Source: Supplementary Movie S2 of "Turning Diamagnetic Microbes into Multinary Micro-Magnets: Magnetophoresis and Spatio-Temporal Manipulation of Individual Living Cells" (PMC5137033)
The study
The authors coat living baker's yeast (Saccharomyces cerevisiae) with shells made by repeated cycles of depositing iron oxide magnetic nanoparticles and then silica, vary the number of cycles, and test how the coated cells behave in magnetic fields.

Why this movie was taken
It is the strong-field part of a pair of movies; the other uses a weaker magnet. Two groups of coated yeast are mixed in a sealed chamber between a slide and a coverslip: cells given 3 coating cycles (dyed blue) and cells given 7 cycles (dyed red). The colours are cell-tracking dyes that only mark the group; they do not report magnetism. A permanent neodymium magnet (270 mT) sits beside the chamber, to the right of the image, giving a field gradient of about 91 mT per cm in the filmed region. Single panel, time-lapse confocal microscopy, one image every 3 s; the printed clock runs from 0 to 75 s. No scale bar is visible in the frames supplied; the paper uses a yeast cell diameter of about 5 µm.

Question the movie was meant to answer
Do cells of each group change position beside this magnet, and if so, in what direction and how fast?

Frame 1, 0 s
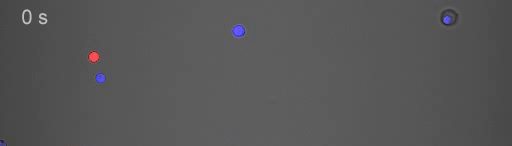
Each yeast cell here is a passive load carrying its own magnetic handle. Budding yeast has no flagella and does not crawl, so a suspended cell normally only sinks, drifts with the fluid and jitters thermally, by roughly a cell diameter or less over 75 s. Its rigid wall supports the added shell of iron oxide nanoparticles and silica. The magnet should magnetise the iron oxide, and the field gradient then pulls the whole cell toward stronger field; viscous drag balances that pull almost instantly, giving a steady speed. If more cycles deposit more iron oxide, 7-cycle cells should outrun 3-cycle cells of similar size, unless bulk flow or sticking to the glass dominates.

At 0 s the cells are sparse. One 7-cycle cell lies about two cell diameters from a 3-cycle cell, a useful pair because both should feel nearly the same field and flow. Another 3-cycle cell sits mid-field, round, unbudded and filled with tracking dye. Nearest the magnet, a dark-rimmed 3-cycle cell shows dye in only part of its outline, perhaps because it is out of focus or its contents are uneven. A further 3-cycle cell is cut off at the far edge. One frame cannot show motion, and a single 7-cycle cell limits the comparison.

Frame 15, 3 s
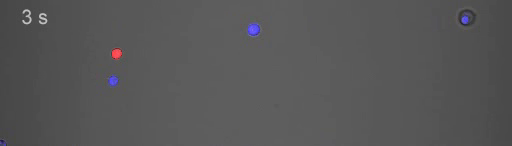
The magnet is pulling coated cells of both groups toward it, and the 7-cycle cell responds most strongly. In one 3 s interval it travels about two cell diameters, roughly 3.4 µm/s if a cell is 5 µm wide, and overtakes its 3-cycle neighbour, which covers little more than half that distance. Thermal jitter cannot produce such coordinated steps. Shared flow alone should carry these neighbours about equally, so the gap probably reflects more iron oxide per cell, though cell size and height above the glass also affect drag.

The mid-field and magnet-side 3-cycle cells advance at intermediate speeds. The latter's dye patch keeps its offset within the dark rim, so they move as one body without visible rotation. The cut-off cell barely moves and may be stuck to the glass.

The overtaking pair also spreads apart by about 2.5 µm across the pull direction. Side-by-side magnetised shells repel, but the magnetic moments implied by these speeds would part cells about 10 µm apart by only about 0.6 µm in 3 s, so jitter or local fluid disturbance must supply most of it.

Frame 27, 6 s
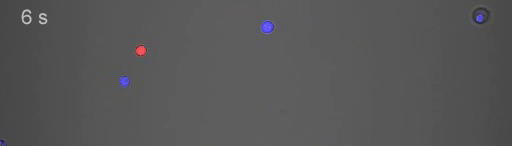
The 7-cycle cell keeps up its pace, travelling a little over two cell diameters toward the magnet (about 3.6 µm/s at 5 µm per cell), as expected when a steady magnetic pull is balanced by drag. Its 3-cycle neighbour covers only about one diameter, so it falls clearly behind. The other two mobile 3-cycle cells advance slightly more than this neighbour, and being nearer the magnet gives them no large advantage. The repeated twofold gap fits a heavier iron oxide load on the 7-cycle cell, but that group is still a single cell.

A faint undyed particle also drifts, partly magnetward and partly sideways, against the cells' sideways direction. It could be tracing weak flow or could itself be magnetic, so flow may add to these speeds. The cut-off cell stays put, strengthening the case that it is stuck.

The isolated mid-field and magnet-side cells share much of the 7-cycle cell's sideways drift, so that drift does not need a close neighbour. A slanted pull or local flow could cause it.

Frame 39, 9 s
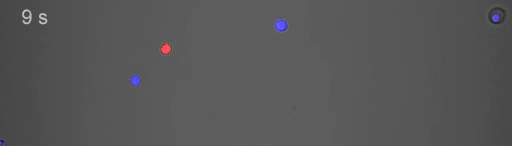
The 7-cycle cell still moves at a nearly constant speed, with drag balancing the pull. It covers just over two diameters toward the magnet (about 3.7 µm/s), while its 3-cycle neighbour covers about one (roughly 1.6 µm/s), so its lead keeps widening. The mid-field 3-cycle cell steps about a quarter farther than that neighbour and the magnet-side one about half as far again. Position probably explains little of this: at 5 µm per cell the view spans only about 0.2 mm, so the stated gradient changes the field by only about 2 mT across it. Differences in shell load, cell size or height above the glass are likelier.

The undyed particle moves magnetward about as fast as the slow 3-cycle cell. If it is a passive tracer, flow carries much of the 3-cycle motion and the magnetic contrast exceeds twofold; if it is loose magnetic material, it says little about flow. It also slips sideways more than any cell, while the magnet-side cell now hardly does, so my earlier shared slant looks too simple.

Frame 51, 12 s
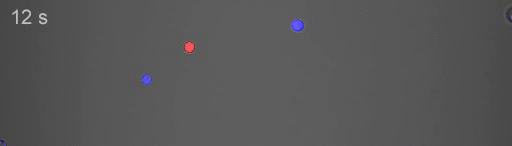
The magnetic pull stays steady, and cell size may help explain why the 3-cycle cells differ in speed. The 7-cycle cell advances another two diameters or so (about 3.5 µm/s), while its 3-cycle neighbour covers about one. The mid-field 3-cycle cell goes about 1.5 times as far as that neighbour, and the magnet-side cell slightly farther still as it leaves the view. Their speeds rank with their apparent sizes. That would make sense if each shell carries iron oxide in proportion to wall area while drag rises only with diameter, so bigger cells move faster, although defocus may enlarge the magnet-side cell's outline.

Size cannot explain the 7-cycle cell's lead: it looks smaller than the mid-field cell yet moves about 40% farther, which favours a denser magnetic load. The undyed particle can no longer be followed, perhaps having left focus, so the flow contribution remains unresolved. The cut-off cell still does not move.

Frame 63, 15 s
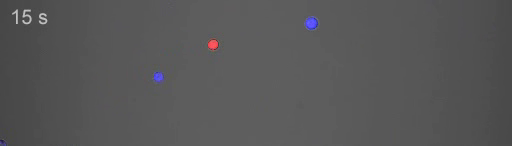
The 7-cycle cell is still pulled at an almost unchanged speed, so its shell seems to hold its magnetic load without visible loss. It covers about two diameters toward the magnet (about 3.5 µm/s), twice the step of its 3-cycle neighbour. The mid-field 3-cycle cell beats that neighbour by only about 1.2-fold this time, against about 1.5-fold before. The ratio of their apparent diameters is about 1.2, so this step fits the size idea and the previous one exceeds it, with only two cells to compare.

The sideways slip is more informative. All three mobile cells shift by a similar small amount, about a quarter of a diameter, although their magnetward speeds differ twofold. A slanted pull should move the 7-cycle cell about twice as far sideways, so weak shared flow now looks likelier. Stage drift is unlikely because the cut-off cell stays put. If this flow also runs magnetward, the true magnetic contrast exceeds twofold, but the shifts are close to measurement error.

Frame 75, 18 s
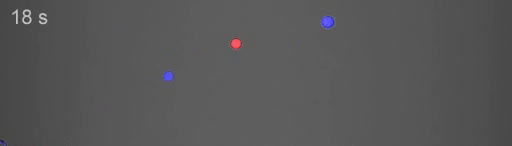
The magnet still draws the 7-cycle cell at the same rate, about two diameters per interval (3.4 µm/s), and it now leads its 3-cycle former neighbour by about six diameters along the pull. That neighbour again covers about one diameter, while the mid-field 3-cycle cell goes about 1.6 times as far, more than its size advantage alone predicts. Thermal jitter probably explains such swings: a 5 µm cell in water should wander roughly 0.5 to 0.7 µm in 3 s, a sizeable fraction of the slow cell's step. The size idea therefore needs averages rather than single steps.

Sideways shifts are only about a tenth of a diameter, within that jitter, so my inference of shared sideways flow from one interval was too confident. A faint undyed particle, possibly the earlier one, moves magnetward about as fast as the mid-field cell. Uniform flow cannot carry it faster than the slow cell, so it is probably magnetic itself, or at a height where flow is faster.

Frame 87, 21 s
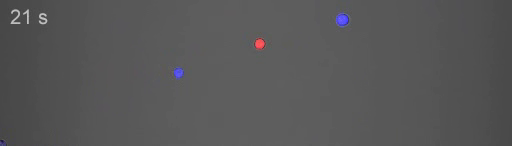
The magnet keeps drawing the 7-cycle cell at about two diameters per interval (3.5 µm/s at 5 µm per cell), against about 1.5 µm/s for its 3-cycle former neighbour, which is now about seven diameters behind. The mid-field 3-cycle cell moves at about 2.2 µm/s. Over the last four intervals it averages about 1.4 times its slower groupmate's step, somewhat above their diameter ratio of about 1.2. A shell load scaling with wall area could give most of that, though two cells cannot exclude different coatings or heights.

The 7-cycle cell is also closing on the mid-field cell from behind, with its lag down from about eight to just over seven diameters. Neither speeds up, as expected if magnetic attraction between cells is negligible this far apart.

Both 3-cycle cells slip sideways by 0.2 to 0.3 diameter, but the 7-cycle cell does not, which argues against a slanted pull. Jitter or uneven flow could explain it. The undyed particle is no longer discernible, so flow remains untested.

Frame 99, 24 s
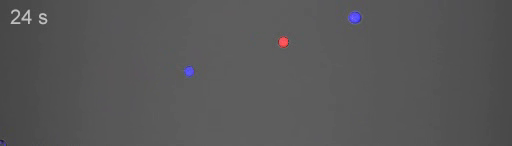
The magnet keeps pulling all three mobile cells steadily, and the 7-cycle cell still gains on both 3-cycle cells. It covers about two diameters (3.5 µm/s at 5 µm per cell), against about 1.6 µm/s for its former neighbour and 1.8 µm/s for the larger 3-cycle cell ahead. The difference of 1.7 to 1.9 µm/s is more telling than either speed, because uniform flow would cancel out of it. Only extra pull, lower drag or flow that varies with height could explain it, and a richer iron oxide load remains the likeliest.

The 7-cycle cell now trails the larger cell by just over six diameters, with about two between their paths. If it passes, the pair will test whether magnetised shells disturb each other at close range; so far neither cell changes pace.

All three slip sideways in the same direction by 0.15 to 0.2 diameter, despite their unequal magnetward speeds. That again suits weak shared flow better than a slanted pull, though each shift is within jitter.

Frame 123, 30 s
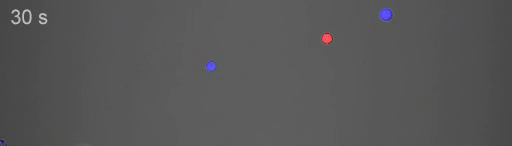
The magnet still tows all three mobile cells toward it at steady average speeds. Over these 6 s the 7-cycle cell covers just under four diameters (3.2 µm/s at 5 µm per cell), twice as far as its former 3-cycle neighbour (about 1.6 µm/s), while the larger 3-cycle cell makes about 2.3 µm/s. If all this motion is magnetic and the fluid is like water, Stokes drag implies pulls of roughly 0.15, 0.08 and 0.13 pN. The bigger 3-cycle cell would thus need almost as much total pull as the smaller 7-cycle cell, consistent with a thinner load spread over more wall; closeness to the glass would raise these values.

The 7-cycle cell now trails the larger cell by just over five diameters, their paths still about two apart. Both step slightly farther in the second 3 s, within jitter; mutual attraction should instead slow the leader. The slowest cell slips sideways most, nearly half a diameter, again arguing against a purely slanted pull.

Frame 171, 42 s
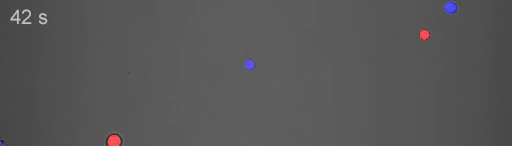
The magnet is still towing the original 7-cycle cell steadily. It averages 3.6 µm/s at 5 µm per cell, against 2.4 for the larger 3-cycle cell and 1.4 for its former neighbour. It has closed to about two diameters behind the larger cell, and neither slows. The slow cell covers only about a third of a diameter in the last 3 s, too large a drop for jitter alone; it may be brushing the glass. Until then its groupmate moved about 1.3 times as fast, slightly above the size ratio.

A faint undyed particle drifts only about 2 µm magnetward in 9 s, while the slow cell covers about 11 µm. If it is non-magnetic and at similar height, flow along the pull contributes little and the pull is mainly magnetic. It slips about 4 µm sideways, more than the slow cell, so jitter or uneven flow still acts on it.

A second, larger 7-cycle cell appears by 42 s. If it is the rim that lingered at the nearby edge, it may have broken free from the glass and advanced over two diameters in 3 s, but its speed needs another frame.

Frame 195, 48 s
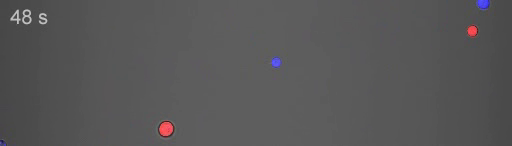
The magnet now tows a second 7-cycle cell steadily, so the high speed is no longer a single-cell result. The larger newcomer averages about 3.8 µm/s at the same scale, against 3.5 for the original and 2.4 and 2.0 for the 3-cycle cells, which supports a denser iron oxide load per cell. But the newcomer is about 1.4 times wider and only about 1.1 times faster, so my wall-area scaling fits the 7-cycle pair poorly; a thinner coat or more drag near the glass could explain it.

The slow 3-cycle cell speeds up again, so its earlier stall was temporary, as brief contact with the glass would produce. The original 7-cycle cell closes to about one diameter behind the larger 3-cycle cell, still about 2.5 to the side, and neither bends nor changes pace, so mutual magnetic attraction stays negligible.

The newcomer slips sideways by about 5 µm, beyond jitter, while an undyed particle hardly drifts before fading. Uniform sideways flow therefore looks unlikely; flow varying with height remains possible.

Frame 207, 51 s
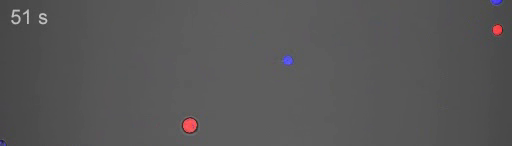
The original 7-cycle cell now draws level with the larger 3-cycle cell that began this contest well ahead of it, the clearest sign so far that the magnet pulls the two groups unequally. It covers just over two diameters (3.7 µm/s, same scale), against about 2.0 for the cell it catches and 1.7 for its former neighbour. Magnetised shells lying side by side should repel, but the gap of about 2.5 diameters widens only within jitter. The larger 3-cycle cell's slow step needs no interaction either, since it made a similar one when far away, and it is now clipped by the edge of the view.

The second 7-cycle cell makes 3.5 µm/s, so despite its greater width it shows no consistent speed advantage, further weakening wall-area scaling. A small dye-poor patch, perhaps a vacuole, stays on its magnet-side half. Rolling along the glass without slipping would have turned the cell nearly half a revolution, so it is probably sliding or suspended.

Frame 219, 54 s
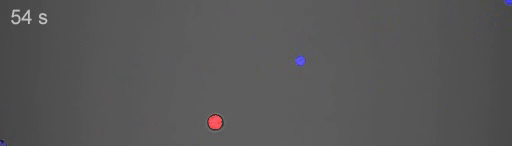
The magnet has now towed the original 7-cycle cell out of view ahead of the larger 3-cycle cell, whose edge is still visible, so the overtaking is complete. To vanish fully it must have made at least about 3 µm/s (same scale), consistent with its earlier speed. The 3-cycle cell moves about 1.9 µm/s, though clipping makes that uncertain.

A second contest is under way. The larger 7-cycle cell makes 3.8 µm/s against 1.9 for the slow 3-cycle cell, repeating the twofold contrast and cutting its lag from almost nine 3-cycle diameters to about seven and a half. It also slips sideways by about 1.4 µm while the slow cell does not, again unlike uniform flow.

The 7-cycle cell's dye-poor patch is still on its magnet-side half, after another interval in which pure rolling would have carried it to the trailing side. Sliding or suspension therefore remains likelier; a lopsided shell held in line by the field might also prevent turning. The cell cut off at the far edge stays put.

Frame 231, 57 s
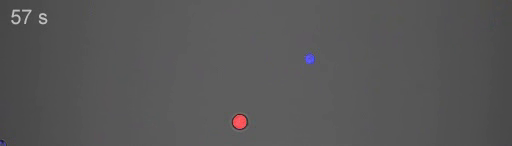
The magnet keeps towing the two remaining mobile cells at unequal but steady rates. The larger 7-cycle cell covers about 3.6 µm/s (same scale) against 1.4 for the slow 3-cycle cell, a 2.6-fold gap, and its lag shrinks from about seven and a half 3-cycle diameters to just over six. The slow cell's step lies within its earlier range, so jitter can explain the wider ratio. The larger 3-cycle cell has now followed the original 7-cycle cell out of view toward the magnet, while the cell cut off at the far edge still does not move.

This time the slow cell slips sideways, by about 0.9 µm, and the 7-cycle cell hardly does, reversing the last interval. That swap suits jitter, so I read too much into the previous slip as evidence about flow.

The 7-cycle cell's dye-poor patch is no longer visible. A vacuole could have shifted out of focus or the cell may have turned, so my case against rolling cannot be extended.

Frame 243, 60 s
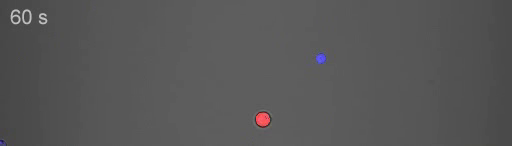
The magnet keeps drawing the last two mobile cells at unequal, steady rates. The larger 7-cycle cell covers about 3.3 µm/s (same scale) against 1.6 for the slow 3-cycle cell, so the ratio is back near twofold and last interval's wider gap was probably jitter. Its lag falls from about six cell diameters to five. The 7-cycle cell again slips sideways, by about 1 µm, while the 3-cycle cell hardly does, so the two still show no common sideways flow.

A small dye-poor patch is visible again on the 7-cycle cell's magnet-side half. If it is the earlier patch, perhaps a vacuole, it probably left and re-entered the focal plane. That does not rule out rolling: the cell has travelled roughly one circumference since 54 s, so a full turn could also bring the patch back. Its absence from the trailing side at 57 s favours sliding or suspension only weakly. The cell cut off at the far edge remains fixed.

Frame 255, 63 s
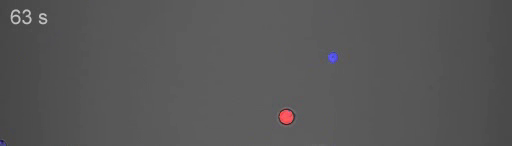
The magnet keeps pulling both mobile cells at nearly unchanged rates, still with about a twofold contrast: the larger 7-cycle cell makes about 3.5 µm/s (same scale) against 1.7 for the slow 3-cycle cell. Its lag shrinks from about five 3-cycle cell diameters to four, with their paths still about five apart.

Both slip sideways in the same direction, by about 1.2 and 0.6 µm, roughly in proportion to their magnetward steps. A slightly slanted pull would produce this, but the slow cell hardly slipped in the previous interval and its shift is within jitter. The 7-cycle cell's repeated slips make jitter alone, which I favoured at 57 s, less convincing for that cell.

A faint dye-poor mark remains on the 7-cycle cell's magnet-side half after travel that would roll it nearly half a turn. If it is the same patch, sliding or suspension is again favoured over pure rolling. The cut-off cell stays fixed.

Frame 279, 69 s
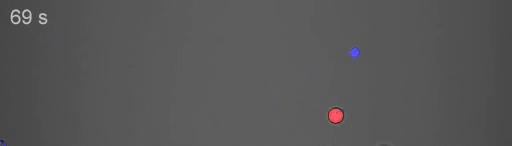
The magnet tows both mobile cells at their established rates. The larger 7-cycle cell averages about 3.6 µm/s (same scale) against 1.6 for the slow 3-cycle cell, cutting its lag from about four 3-cycle diameters to under two.

The slow cell slips sideways about 2 µm, while the 7-cycle cell shifts about 1 µm and then partly returns. A slanted pull should deflect the faster cell more, so the proportional slips I noted at 63 s were probably chance. Mutual repulsion at over five diameters apart is unlikely; jitter or local flow fits better.

An undyed rim is advancing magnetward along the nearby edge at roughly 4.5 to 5 µm/s, faster than either cell. It may be the top of a heavily loaded cell or clump, but its group is unreadable.

The 7-cycle cell's dye-poor patch moves from its magnet-side half toward its middle after travel equal to about one full roll. Modest turning or a shifting vacuole could explain this; pure rolling remains unlikely. The cut-off cell stays fixed.

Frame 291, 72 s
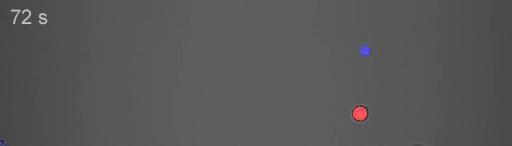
The magnet brings the larger 7-cycle cell almost level with the slow 3-cycle cell, nearly completing the second contest. The 7-cycle cell makes about 3.6 µm/s (same scale) against 1.6, and its lag falls from under two 3-cycle diameters to about half of one. Neither changes pace, as expected if each is pulled independently and a heavier iron oxide load drives the faster one.

The gap across the pull stays unchanged at over five diameters. Side-by-side magnetised shells repel, but the moments implied by these speeds would make that push far smaller than jitter at this distance, so the steady gap neither shows nor rules it out. Both cells slip sideways by about 0.9 µm in the same direction despite unequal magnetward speeds. Weak shared flow would do this, but so could chance jitter. The cut-off cell stays fixed, arguing against stage drift.

The undyed rim advances at roughly 4.8 µm/s and nearly leaves view, keeping its lead in speed, though its group remains unknown. One faint dye-poor mark stays on the 7-cycle cell's magnet-side half, while another appears on the trailing half, so the marks are only weak evidence about turning.

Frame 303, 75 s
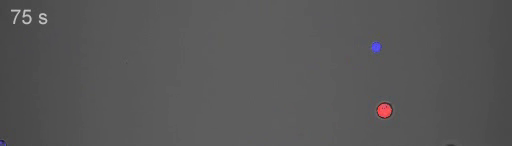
The magnet completes the second overtaking: pulled harder than its neighbour, the larger 7-cycle cell goes from half a 3-cycle cell diameter behind the slow 3-cycle cell to about 0.7 ahead. It makes about 3.6 µm/s (same scale) against 1.6. Both tracked 7-cycle cells have now passed a 3-cycle cell at similar speeds, best explained by more iron oxide per shell, although two cells cannot exclude differences in coating quality or height.

Neither cell changes pace, and their separation across the pull stays near 5.5 diameters, so mutual repulsion remains undetectable. Both slip sideways together again, by 1.2 to 1.5 µm, about twice the expected jitter, and the slower cell slips at least as far. Weak shared flow would do that, but one interval cannot exclude a slightly slanted pull with jitter added.

Small dye-poor spots keep roughly their place in the 7-cycle cell over nearly half a rolling turn, favouring sliding or suspension. The undyed rim still advances at about 5 µm/s, and the cut-off cell stays fixed.

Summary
Coated yeast cells act as passive magnetic loads. The magnet magnetises the iron oxide in each shell, the field gradient pulls the whole cell, and viscous drag quickly sets a steady speed. Taking 5 µm for the diameter of the smaller cells, the first 7-cycle cell averages 3.5 µm/s toward the magnet from 0 to 42 s. Its 3-cycle neighbour averages 1.6 µm/s over 75 s, and a larger 3-cycle cell 2.2 µm/s to 42 s.

The 7-cycle cell passes its neighbour by 3 s, draws level with the larger 3-cycle cell at 51 s and leaves view ahead of it by 54 s. A second, larger 7-cycle cell appears by 42 s, averages 3.7 µm/s and passes the slow 3-cycle cell by 75 s. One 3-cycle cell stays fixed throughout.

Whole tracks leave the sideways slip unexplained. Three of the four long tracks slant by about 6° and the first 7-cycle cell's by about 4°, as a slightly slanted pull might give. Yet the first three cells slip sideways at similar speeds, about 0.2 µm/s, as weak shared flow would give. The second 7-cycle cell slips faster only from 42 to 54 s, then at the same rate as the others.

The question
The movie answers direction and relative speed clearly for the cells seen, but cause and group averages only partly. Every mobile cell moves toward the magnet. The two 7-cycle cells travel at about 3.5 and 3.7 µm/s. The two 3-cycle cells with long tracks travel at 1.6 and 2.2 µm/s, and a third, briefly seen, is somewhat faster than its groupmates. The 7-cycle cells are thus about 1.6 to 2.2 times faster.

Frames at 0, 15 and 42 s show the first contest; 42, 57 and 75 s show the second. More iron oxide per cell is the likeliest cause, but cells are few, absolute speeds rest on assumed size, and the movie contains no uncoated or magnet-free control to measure flow. In the companion weak-field movie two 7-cycle cells also move toward the magnet, at about 2.9 and 2.1 µm/s on the same pixel scale, while three 3-cycle cells stay fixed without visible jitter. Those look attached, so they do not measure flow either.

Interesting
First, size predicts speed inconsistently. The larger 3-cycle cell is about 1.2 times wider and 1.4 times faster than the slow one, yet the second 7-cycle cell is 1.4 times wider than the first and hardly faster. In the weak-field movie the wider 7-cycle cell is about 1.4 times faster than the smaller one. Coat density may vary with wall surface or cell age, or drag may differ with height. Confidence is low; tracking many cells in three dimensions and then measuring iron per cell would test it.

Second, adhesion may compete with magnetic pull. One 3-cycle cell never moves (0 to 75 s), and the slow cell briefly stalls near 42 s. The fixed cell's position varies by only about 0.1 µm, far less than a free cell's jitter, so it is very probably attached; the slow cell's contact with glass is a guess. Comparing passivated with bare glass, while raising the field gradient, would test it.

Third, dye-poor spots stay mostly on the magnet-side half of the larger 7-cycle cell from 42 to 69 s, though they vanish at 57 s and shift sideways, and others lie on its trailing half at 72 and 75 s. They could be vacuoles in a cell that slides without rolling, perhaps held by a lopsided shell. Confidence is low; vacuole dye, fast z-stacks and a rotated magnet would tell.

